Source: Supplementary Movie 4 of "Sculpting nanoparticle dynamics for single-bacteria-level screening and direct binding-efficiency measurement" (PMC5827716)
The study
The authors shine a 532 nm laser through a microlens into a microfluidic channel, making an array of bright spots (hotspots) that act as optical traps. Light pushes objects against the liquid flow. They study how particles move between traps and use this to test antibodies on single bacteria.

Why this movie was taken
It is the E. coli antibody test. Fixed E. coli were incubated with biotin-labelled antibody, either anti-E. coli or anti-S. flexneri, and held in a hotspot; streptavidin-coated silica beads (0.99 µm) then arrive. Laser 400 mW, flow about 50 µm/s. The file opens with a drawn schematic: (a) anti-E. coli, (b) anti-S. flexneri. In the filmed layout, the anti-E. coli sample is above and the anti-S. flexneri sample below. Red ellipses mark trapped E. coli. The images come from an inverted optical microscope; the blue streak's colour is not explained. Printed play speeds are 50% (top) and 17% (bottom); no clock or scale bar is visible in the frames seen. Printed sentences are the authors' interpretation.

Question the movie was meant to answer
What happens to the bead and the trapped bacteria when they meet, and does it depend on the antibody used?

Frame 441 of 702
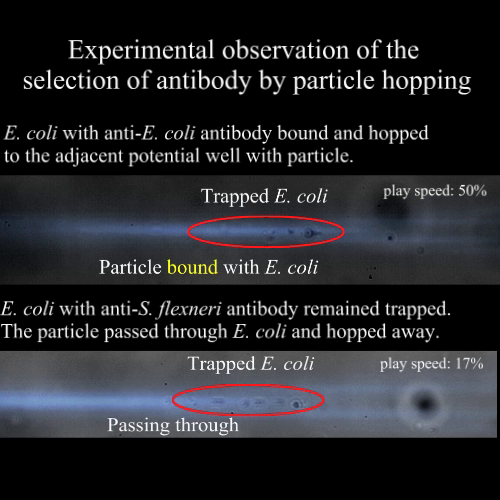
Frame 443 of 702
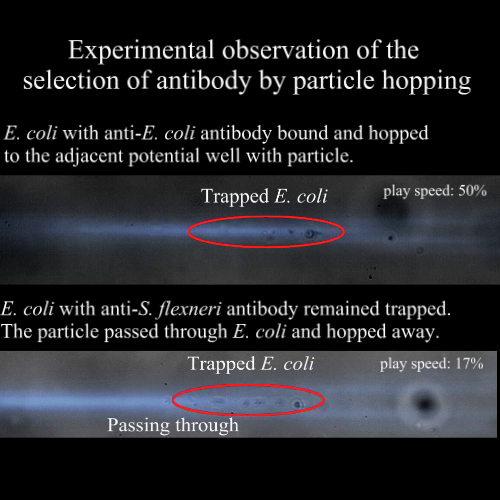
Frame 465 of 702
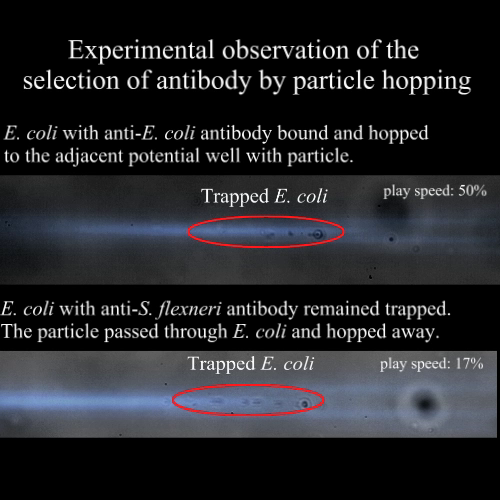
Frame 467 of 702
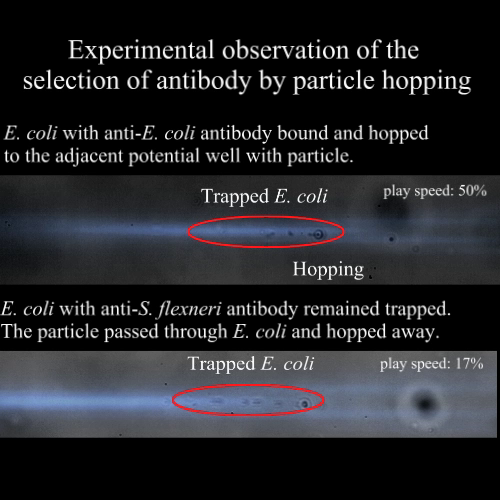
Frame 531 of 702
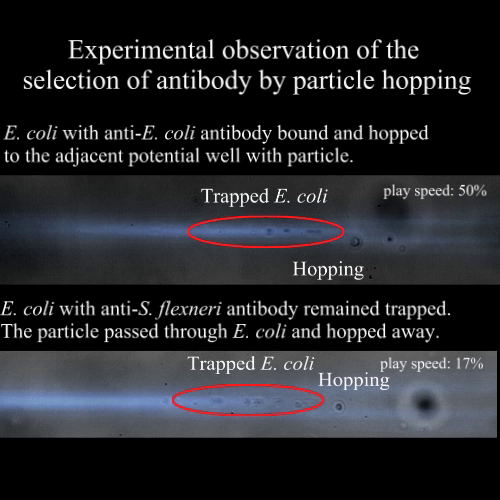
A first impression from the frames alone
The clearest antibody-treated cell is passed end to end and released despite the longest overlap. Seen: the bead moves slowly over the rod from its near end to its far end, and by 531 the whole rod is behind it, near its old place and still aligned with the streak. Established: streptavidin-biotin bonds do not let go on this scale of force and time once several form. Inference: either the surfaces never met, or this cell, or the exposed part of its envelope, carries little accessible biotin. The best-resolved cell therefore contradicts a simple rule that anti-E. coli cells bind, and points to cell-to-cell variation or a geometric miss.

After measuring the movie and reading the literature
A coated bead passes one bacterium without capture
A bead that the authors say is already carrying one antibody-labelled bacterium slides across the image of another labelled bacterium and leaves it in place, probably because the two lay at different depths, although depth was not measured.

What must be said first: the cause is untested. Depth and biotin per cell would decide it, and neither was recorded.

The event is real, in 1 of 1 pass. The bead reaches the lengthwise rod at about frames 425-431 and clears it at about 491-497. The rod spans x=309-321 just before and 307-320 just after, while the bead moves on by more than 30 pixels. One unbroken rod track crosses the bead's track, so the same cell is left behind, neither carried along nor turned. By the clock in Fig. 5e the overlap lasts about a quarter of a second (my conversion).

The bead's slowing is not a sign of sticking, since the control bead slows too. One measurement is awkward: rod and neighbouring cell both shift two or three pixels sideways during the pass and return, yet their sideways positions do not vary together when the bead is away. The bead may therefore act on both, through light, flow or touch. The focus of the bead gave no usable depth signal.

My best explanation, at about 60%, is a pass at different depth without useful contact. The bead's centre stays close to the rod's axis in projection, so the two can hardly have changed places in one plane (inference). The paper describes this for plain beads: in Movie 1 and Fig. 2 a bead starting off-plane along the viewing axis goes past a trapped bead, which the text calls non-contact, and simulated particles are drawn in from 20 micrometres above and below. That is a precedent, not a test on cells, and the simulation also has particles converging on the central plane. A bead face blocked by E. coli 1, said to be already attached, is about 15%; brief contact 10%; a poorly labelled cell 10%.

The pattern is not unique to the rod. In this sample 2 cells were followed clearly past the bead, the rod and its neighbour; in Movie 5 the bead labelled as bound leaves 2 elongated bodies behind. In the non-specific panel the bead also overlaps cells without taking them, but those cells lack the specific label.

It does not contradict the paper, which counts beads that leave with a cell, 93% against 7%, and speaks of capturing a single cell. Fig. 5e itself shows the rod still trapped at the end, and Supplementary Fig. 11a shows cells left behind, without comment. The first reader's sighting stands, and so does the geometric-miss half of the inference; variation between cells has no direct support. The finding is ordinary: overlap in a projected image cannot be scored as contact.

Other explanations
1. The bead already carried E. coli 1 and presented a shielded or unsuitable face (about 15%). For: Fig. 5e labels 'Particle and E. coli 1' before the rod; two faint bodies before the pass and one just after. Against: one cell covers only part of a bead; the attached cell is not resolved. 
2. Contact was made but too brief or badly placed (about 10%). For: grazing contact not excluded. Against: overlap of about 0.26 s is longer than the <100 ms the authors infer for binding. 
3. This cell, or this part of it, has little reachable biotin (about 10%). For: 7% of anti-E. coli events had no cell hopping. Against: no per-cell label was read; at least one other cell was passed as well; the authors say cells were saturated. 
4. Artefact, cell swap, camera shift, or a bond that formed and broke (about 5% together). Against: continuous track, fixed debris, no joint motion along the flow.

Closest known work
PMC5827716, the source, is the nearest paper and the only one opened. Same: Fig. 5e shows this event, and Fig. 2 and Movie 1 show bypass of a trapped particle by another. Left as new: only measured overlap and displacement of a cell the paper shows but does not mention. PMC12834865 (abstract seen, not opened): bulk capture of E. coli O157 depends on antibody amount. Seven searches showed no closer study; only titles and openings were seen.

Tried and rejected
Focus change as evidence of depth: rejected. Slowing as sticking: rejected, the control bead slows too. Sideways shift as a pull on the rod alone: not supported, the neighbour shifts too, but a bead effect on both remains open because they do not normally co-vary. Two automatic bead trackers failed, so the bead path is a seeded refinement, good to about 2 px and worse where rod and bead overlap. Rod template tracking slid on to the bead at about 457-481. Claim that many labelled cells were passed: narrowed to 2 followed clearly (rod and neighbour); the blurred and small bodies merge near x=270 and were not followed individually. Crops in checks missed the target.

